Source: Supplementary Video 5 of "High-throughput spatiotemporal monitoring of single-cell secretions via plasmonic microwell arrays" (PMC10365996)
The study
The authors build a label-free imaging system in which single cells sit in open PDMS microwells on a gold film perforated with nanoholes. Antibody binding to the coated gold changes the transmitted near-infrared light, so one camera records both cell appearance and secretion over time.

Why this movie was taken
It is one of several optical recordings of representative, untreated cells of a clonal mouse hybridoma line (anti-CD45.1, IgG-producing), each paired with a separate computed secretion map. One cell was dispensed into a well 200 µm in diameter whose floor carries protein A/G to capture IgG. This is the greyscale transmitted-light view, single panel, with no fluorescent marker. The yellow line is the cell boundary drawn by a machine-learning (random forest) tracker. Images were taken every 10 min; the printed clock runs from 0 to 490 min, within a 12 h experiment. No scale bar.

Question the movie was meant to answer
What do the position, shape and appearance of this single cell do over the hours in which its secretion is monitored?

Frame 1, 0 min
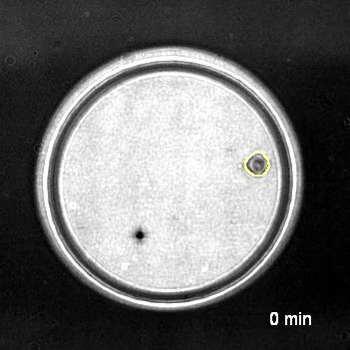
A single hybridoma cell, a fusion of an antibody-producing B cell with a myeloma cell, sits alone on the well floor. Such cells combine endless growth with a plasma-cell-like secretory programme: IgG heavy and light chains are assembled in a large endoplasmic reticulum, pass through the Golgi and leave continuously by exocytosis. Released anti-CD45.1 IgG should diffuse outward and be caught through its Fc region by protein A/G on the gold. That binding is computed into a separate map, so this view reports the cell's body, not its output. Hybridomas normally grow in suspension or attach weakly, so this one may roll, drift or crawl, and over eight hours it could also grow, divide or die. Each would change where and how IgG reaches the floor.

At the start the cell is compact and nearly round, roughly 15–18 µm across judged against the 200 µm well, and lies less than one cell diameter from the side wall. Its intact, smooth edge and textured interior, with no blebs or fragments, suggest a living, unspread cell, although one still image cannot prove viability. It shows no protrusions or cleavage furrow. The small, dense speck across the well lacks cell structure and is untracked, probably debris or a film defect.

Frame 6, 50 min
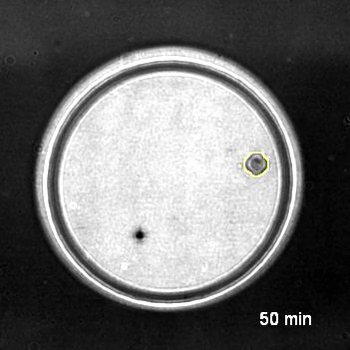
The hybridoma cell stays put and keeps its rounded form through the first 50 minutes: its centre moves by only about a micrometre, no more than the jitter of the tracked boundary, and it neither spreads, extends protrusions nor begins to furrow. For a cell type that normally holds on weakly, this suggests that it has settled and that the still medium in the well is not pushing it around. Weak adhesion to the coated floor may help, but these images cannot separate that from simple resting under gravity.

The cell's internal texture differs slightly from one image to the next, which could reflect organelles shifting, the cell turning in place or a small focus change. With a fixed source, any IgG it releases should build up around one spot near the wall, though this view does not show secretion. The dense speck has not moved either, consistent with stuck debris or a film defect.

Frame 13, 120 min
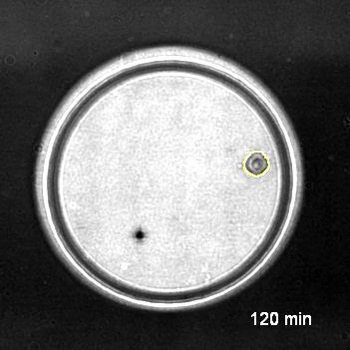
The hybridoma cell stays settled beside the wall for another 70 minutes, rounded and unspread, with no net movement, blebbing or furrow. Its outline is at most marginally wider, by about half a micrometre, so growth cannot be claimed. Hybridomas in standard culture double in roughly one to two days (PMC13509340), so two hours without division fits an ordinary interphase cell, though these frames cannot place it in the cycle.

From about 100 minutes the cell's interior transmits more light and looks more ringed, with a paler centre, where earlier it was darker and mottled. The surrounding floor does not brighten with it, so the change belongs to the cell's own image. Organelles may have rearranged or the cell may have turned or changed height slightly, but a small focus shift would look similar, so this is not evidence of altered secretion. A brief point on the outline at 100 minutes, on the side facing the well centre, is not a convincing protrusion: it reaches toward a tiny grain already there at 50 minutes and is gone by 110. The intact edge favours survival, while release of IgG remains invisible here.

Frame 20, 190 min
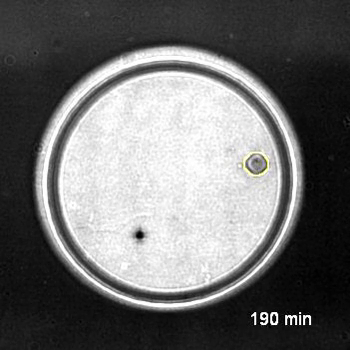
The hybridoma cell remains settled beside the wall for another 70 minutes, round and unspread, with no measurable displacement or growth and no furrow or blebs. After more than three hours this looks like a stable resting position rather than a pause before crawling. Lymphoid cells that migrate usually polarise, with a leading edge and a trailing uropod, and this cell shows neither. Its intact outline still favours survival, but stillness alone cannot show how active its metabolism is.

The ringed interior with a paler centre, noted at 120 minutes, comes and goes and is more even at 190, so the ring itself was probably not a lasting rearrangement of organelles. The cell body nevertheless stays on average a little paler than in the first 90 minutes, while the floor around it is unchanged; a slightly different height or thickness is one possible reason. The outline again points briefly toward the neighbouring grain at 180 minutes, then closes by 190, which supports reading the earlier point as the tracker catching the grain. If the cell is secreting, its IgG is still entering the well from the same off-centre spot.

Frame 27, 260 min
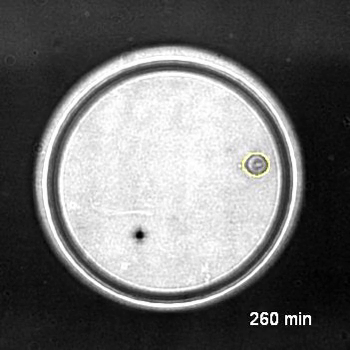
The hybridoma cell stays settled beside the wall, still rounded, with no net movement, furrow or blebs after more than four hours. Its interior pales steadily over this interval, from a little over half the brightness of the bare floor at 190 minutes to about two thirds at 260, without a matching change in the floor. By 260 its tracked outline is also roughly a micrometre wider along the axis toward the wall. Slow interphase growth, slight flattening onto the floor or a small height change could each contribute. The widening is near the tracker's error, so growth is still unproven, and paler contents do not indicate altered secretion. The intact edge argues against lysis. The outline reaches toward the neighbouring grain again at 240 and 250 minutes and withdraws by 260, as in the earlier tracking lapses.

Far from the cell, near the dense speck, a thin fibre-like streak absent at 180 minutes is present at 190, then shifts and straightens; most of it holds still from about 220. It has no link to the cell, so it is probably debris rather than a cell process. If it is a loose strand, the medium was not perfectly still, and the cell's steadiness would then slightly favour weak adhesion over simple resting.

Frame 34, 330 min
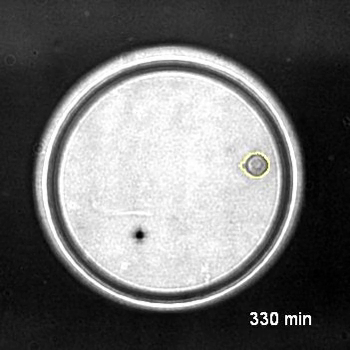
The hybridoma cell holds its place beside the wall while its contour fills out and becomes more nearly circular, with a more even interior around a faint central ring. At 260 minutes it was slightly elongated toward the wall. By 330 the tracked outline has gained roughly 1–1.5 µm across the other axis, and its mean diameter has grown by about 1 µm, mostly after 300 minutes; the dark rim of the cell body moves outward by a similar amount. Because several time points agree, slight enlargement is now more plausible, as in a growing interphase cell, although rounding or a small height change could also contribute. Cells elsewhere round up before mitosis, but this one was never spread and shows no furrow or chromosome plate, so division cannot be inferred. The paling of the interior levels off from about 280 minutes, before most of the widening, so the two changes need not share a cause.

The outline's point toward the neighbouring grain is absent from 260 to 300 minutes but persists from 310 to 330. It still ends at the grain, so the tracker is probably including it, perhaps because the cell's edge has come closer, though a small attachment cannot be excluded. With no blebbing or lysis, the cell remains a potential IgG source at the same spot.

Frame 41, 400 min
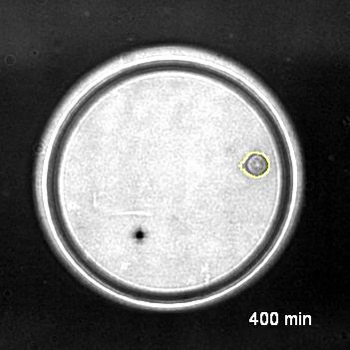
The hybridoma cell remains settled beside the wall, rounded and intact, with no measurable displacement, furrow or blebs after nearly seven hours. The fuller, nearly circular contour reached by 330 minutes persists to 400, at about 20 µm across, but does not measurably widen further. It was therefore not a one-frame tracking error. A plateau also means that steady growth is not demonstrated: slow interphase growth could be too small to resolve here, while a slight change in shape or height would fit equally well. The lack of division so far is still unremarkable for a hybridoma cycle.

A small bright spot near the cell's centre varies between time points, strongest around 360–380 minutes, and the interior is more mottled by 400. Organelle movement, slight rotation or focus could cause this, so it does not report secretion. The outline's point ends at the neighbouring grain without lengthening. At 370 minutes it vanishes for one time point, leaving the grain separate and in place beside an otherwise unchanged cell, then returns. That favours the tracker intermittently including the grain over an exploring protrusion. If IgG release continues, its source has not moved.

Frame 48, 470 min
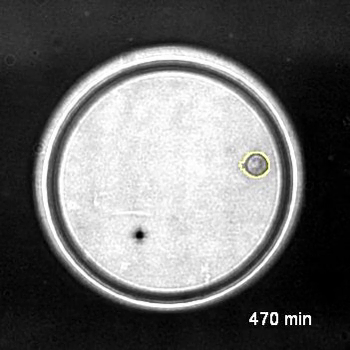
The hybridoma cell does not visibly change over these 70 minutes. It stays settled beside the wall, round and intact, with no displacement beyond tracking error and no furrow, blebs or spreading. The fuller contour reached by about 330 minutes has now held for more than two hours without widening, so the enlargement was a small, lasting step. A slight change in shape or height explains that at least as well as continuous growth. The interior still shifts between mottled and more even, with no lasting trend, and the outline's point remains fixed at the neighbouring grain.

Nearly eight hours without division is still compatible with one interphase in a typical hybridoma cycle, and the intact edge gives no sign of lysis. Gradual loss of viability without lysis cannot be excluded. Any IgG released throughout would have come from one nearly stationary source near the wall, so changes in the paired secretion map over this period are unlikely to come from cell migration.

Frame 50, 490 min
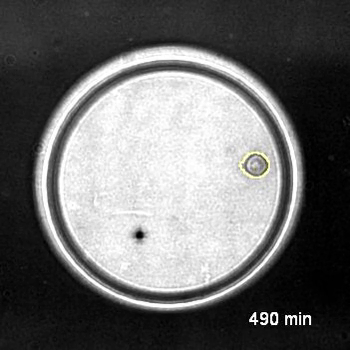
The hybridoma cell ends the recording as it has spent nearly all of it: settled beside the wall, rounded and intact, with no furrow, blebs or spreading. Its position and outline do not measurably change between 470 and 490 minutes, and the outline still includes the neighbouring grain. The interior again shows a ring and a small central spot, part of the variation seen before.

Over eight hours, two modest changes lasted: the cell body became gradually paler between about 100 and 280 minutes, and its contour then became slightly fuller, by about 1–1.5 µm in diameter. Neither identifies growth, flattening, swelling or a height change by itself. The cell otherwise behaved as a nearly fixed, possibly weakly adherent source, without visible migration, division or lysis. Changes in its paired IgG map would more likely reflect release, diffusion and capture than relocation, although this view cannot show secretion. Division or death later in the 12-hour experiment remains possible.

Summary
A hybridoma cell is an immortal antibody factory. Such cells elsewhere fold and assemble IgG in the endoplasmic reticulum, pass it through the Golgi and release it continuously by exocytosis. Here, released IgG should diffuse and be caught by protein A/G on the floor, but this view shows only the cell body. At 0 min the cell rests near the wall, rounded, compact and unspread. It stays there throughout; its centre shifts by no more than about 1–2 µm, close to tracking error. Its interior pales gradually between about 100 and 280 min, from roughly half to almost three quarters of the brightness of the bare floor, and stays pale; mottled and ringed textures come and go on top of that trend. Between about 300 and 350 min its contour becomes slightly fuller, by about 1–1.5 µm in diameter, after which it holds to 490 min. The outline's point appears at 100, 180 and 240–250 min and from 310 min, except at 370. It ends at a grain present from the start, so it is probably not a protrusion. The cell shows no furrow, blebs or lysis. The paired map of the same well shows captured signal hugging the cell within about 30 min and building up there to 490 min, as expected from one nearly fixed, off-centre source.

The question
The movie answers clearly for position and gross shape: the cell stays beside the wall and remains rounded and undivided from 0 to 490 min (compare 0, 260 and 490). It answers only partly for size. The fuller contour is visible by comparing 0 with 400 or 490 min, but the change is only 1–1.5 µm and could be growth, flattening, swelling or a height change. Appearance does change lastingly, toward a paler body, but neither that nor the texture can be assigned to organelles. Viability is supported by the intact edge but not proven. Secretion is not answered in this view, nor are the remaining hours of the 12 h experiment.

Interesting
First, the cell never polarises or leaves its place. Other mouse hybridomas that secrete IgG also carry some on their surface (PMC4552657), which might tether the cell to protein A/G, although gravity could suffice. Immobility is well supported; tethering is a guess. Gentle flow over floors with and without protein A/G, or blocked with free IgG, would test it.

Second, the cell pales first and becomes fuller later. The type I hybridoma in a companion movie also pales, less strongly, without enlarging, so paling alone does not mean growth; thinning, a height change or an optical effect of the floor beneath could cause it. The fuller contour could be interphase growth, flattening or swelling from early loss of volume control. The two changes are well supported, their causes are not. Quantitative phase imaging would separate dry-mass gain from swelling, with a viability dye and a cell-cycle reporter.

Third, a grain lies beside the cell throughout, and the tracked outline includes it almost continuously from 310 min. It could be debris, a cell-derived particle or an attachment point. Contact is uncertain. Membrane dye and higher-resolution imaging would show whether it has a membrane and joins the cell.

